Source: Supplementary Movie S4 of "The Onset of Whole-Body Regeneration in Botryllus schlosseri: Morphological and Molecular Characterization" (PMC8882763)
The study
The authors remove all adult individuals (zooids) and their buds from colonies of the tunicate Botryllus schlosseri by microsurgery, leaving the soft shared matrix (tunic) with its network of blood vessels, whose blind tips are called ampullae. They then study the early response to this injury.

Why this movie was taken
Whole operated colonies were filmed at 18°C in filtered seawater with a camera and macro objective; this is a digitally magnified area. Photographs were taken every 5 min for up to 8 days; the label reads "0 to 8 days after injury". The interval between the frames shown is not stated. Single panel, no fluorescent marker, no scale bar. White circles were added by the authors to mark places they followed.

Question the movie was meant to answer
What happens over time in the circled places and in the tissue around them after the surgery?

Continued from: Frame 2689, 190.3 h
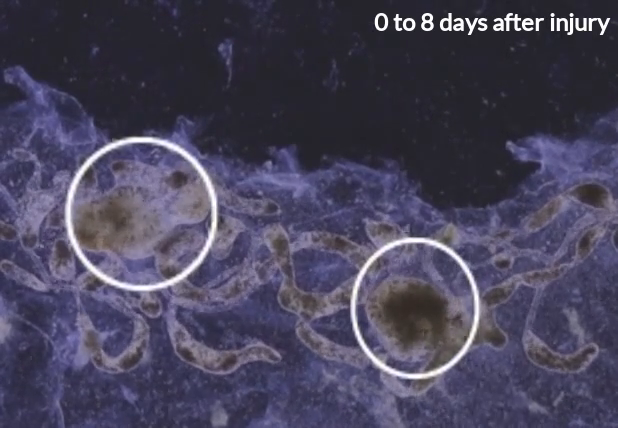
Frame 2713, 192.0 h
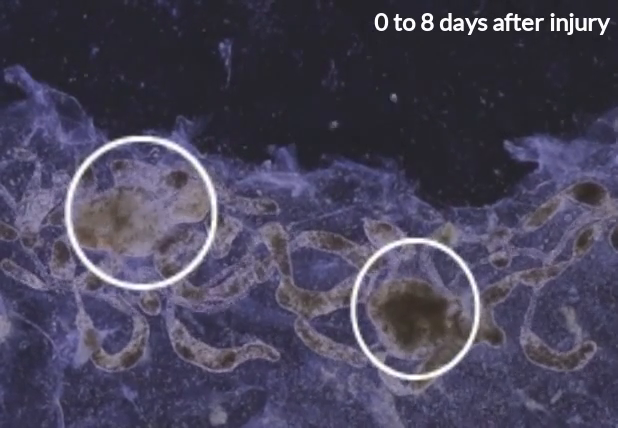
The second circled body loses its tidy rim-and-core arrangement within about half an hour. By 190.9 h its dark core has frayed and pigment has re-entered the deep-side vessel, narrowing the pale border there, and it stays that way to 192.0 h while the outer outline barely changes. The vessel's change is no larger than those seen between single photographs since about 124 h, so it is probably one more shift of pigmented hemocytes through an open connection, not tissue growth or loss. The body itself remains full.

The first body keeps its lobes and knob, with only slight repatching of its brown contents. Near the cut, a small vessel swelling gains pigment by 191.7 h as the round tip beside it pales, probably local hemocyte exchange. The other ampullae hold still.

At day 8, the vasculature has survived and remodelled around two lasting bodies, at least one of which appears to exchange blood with it. Without a resolved heart, gut or siphon, the movie alone does not show that either is a regenerated zooid.

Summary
A *Botryllus* remnant is a soft tunic threaded by contractile, blood-filled vessels. With the zooids gone, their hearts no longer drive blood, so vessel and ampulla contraction probably takes over; beating itself is not resolved. From 0 to about 21 h, the stalks and then the ampullae shorten through the tunic, past a dark body that stays in place, and crowd into a mass along the wound. From about 23 to 58 h that mass becomes a band and then resolves into folded tubes, so much of the apparent merging was overlap. Some ampullae push out again from about 40 h and, by 58–68 h, curl into hooks. Afterwards the network mostly respaces and shifts hemocytes locally.

Two pale lumps at the cut move in with the vessels during the first day. Tawny pigment appears at both circled places at about 45–46 h. The first body's pigmented area peaks near 149 h and then roughly halves as it pales, while its outline persists; the second's keeps increasing to the end. From about 124 h, the vessel joined to the second body darkens and clears between photographs, probably as blood passes in and out.

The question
The movie answers this largely, but not to the end. It clearly shows that the surrounding vasculature survives, retracts (0.0 to 21.2 h), re-extends, and separates into remodelled tubes (93.0 h). It also shows two persistent bodies enlarging at the circled places (93.0, 148.7 and 192.0 h), the first into a broad lobed mass and the second into a rounded, dark-centred sac that seems to share blood with a vessel. Bud-like development is the likeliest reading, but swollen, hemocyte-packed vessels remain possible because no heart, gut or siphon is resolved. The authors' circles follow both places from the first frame, which implies they link the bodies to the lumps. That fits other work in this species, where zooids appearing after such surgery came from overlooked bud tissue that migrated to the vessels, and vessels alone formed none (PMC8675491). Crowding hides the first lump at about 28–42 h, so this movie alone does not prove its continuity.

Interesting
1. Ampullae retract, then some lengthen again from about 40 h. Regression followed by re-extension is known after this surgery (PMC8675491). I am confident of the reversal, less so of growth. Tracking epithelial cells with a membrane dye, measuring proliferation with EdU and inhibiting myosin would separate contraction, refilling and growth.

2. The second body and its vessel change in opposite directions from one photograph to the next after about 124 h. This suggests an open, pulsing connection. A new heart is possible, since leftover buds start beating at about 3–6 days (PMC8675491), but vessel contractions with a period near 90 s (PMC9720745) could do the same. Video at several frames per second, before and after cutting the connecting vessel, would decide.

3. Both bodies probably come from lumps outside the vessels rather than from blood cells. I favour this because the second lump crosses the tunic as a round knob and both gain pigment together. Sectioning the lumps at 0 h, photoconverting their cells or removing them, and staining day-8 bodies for organ markers would test it.

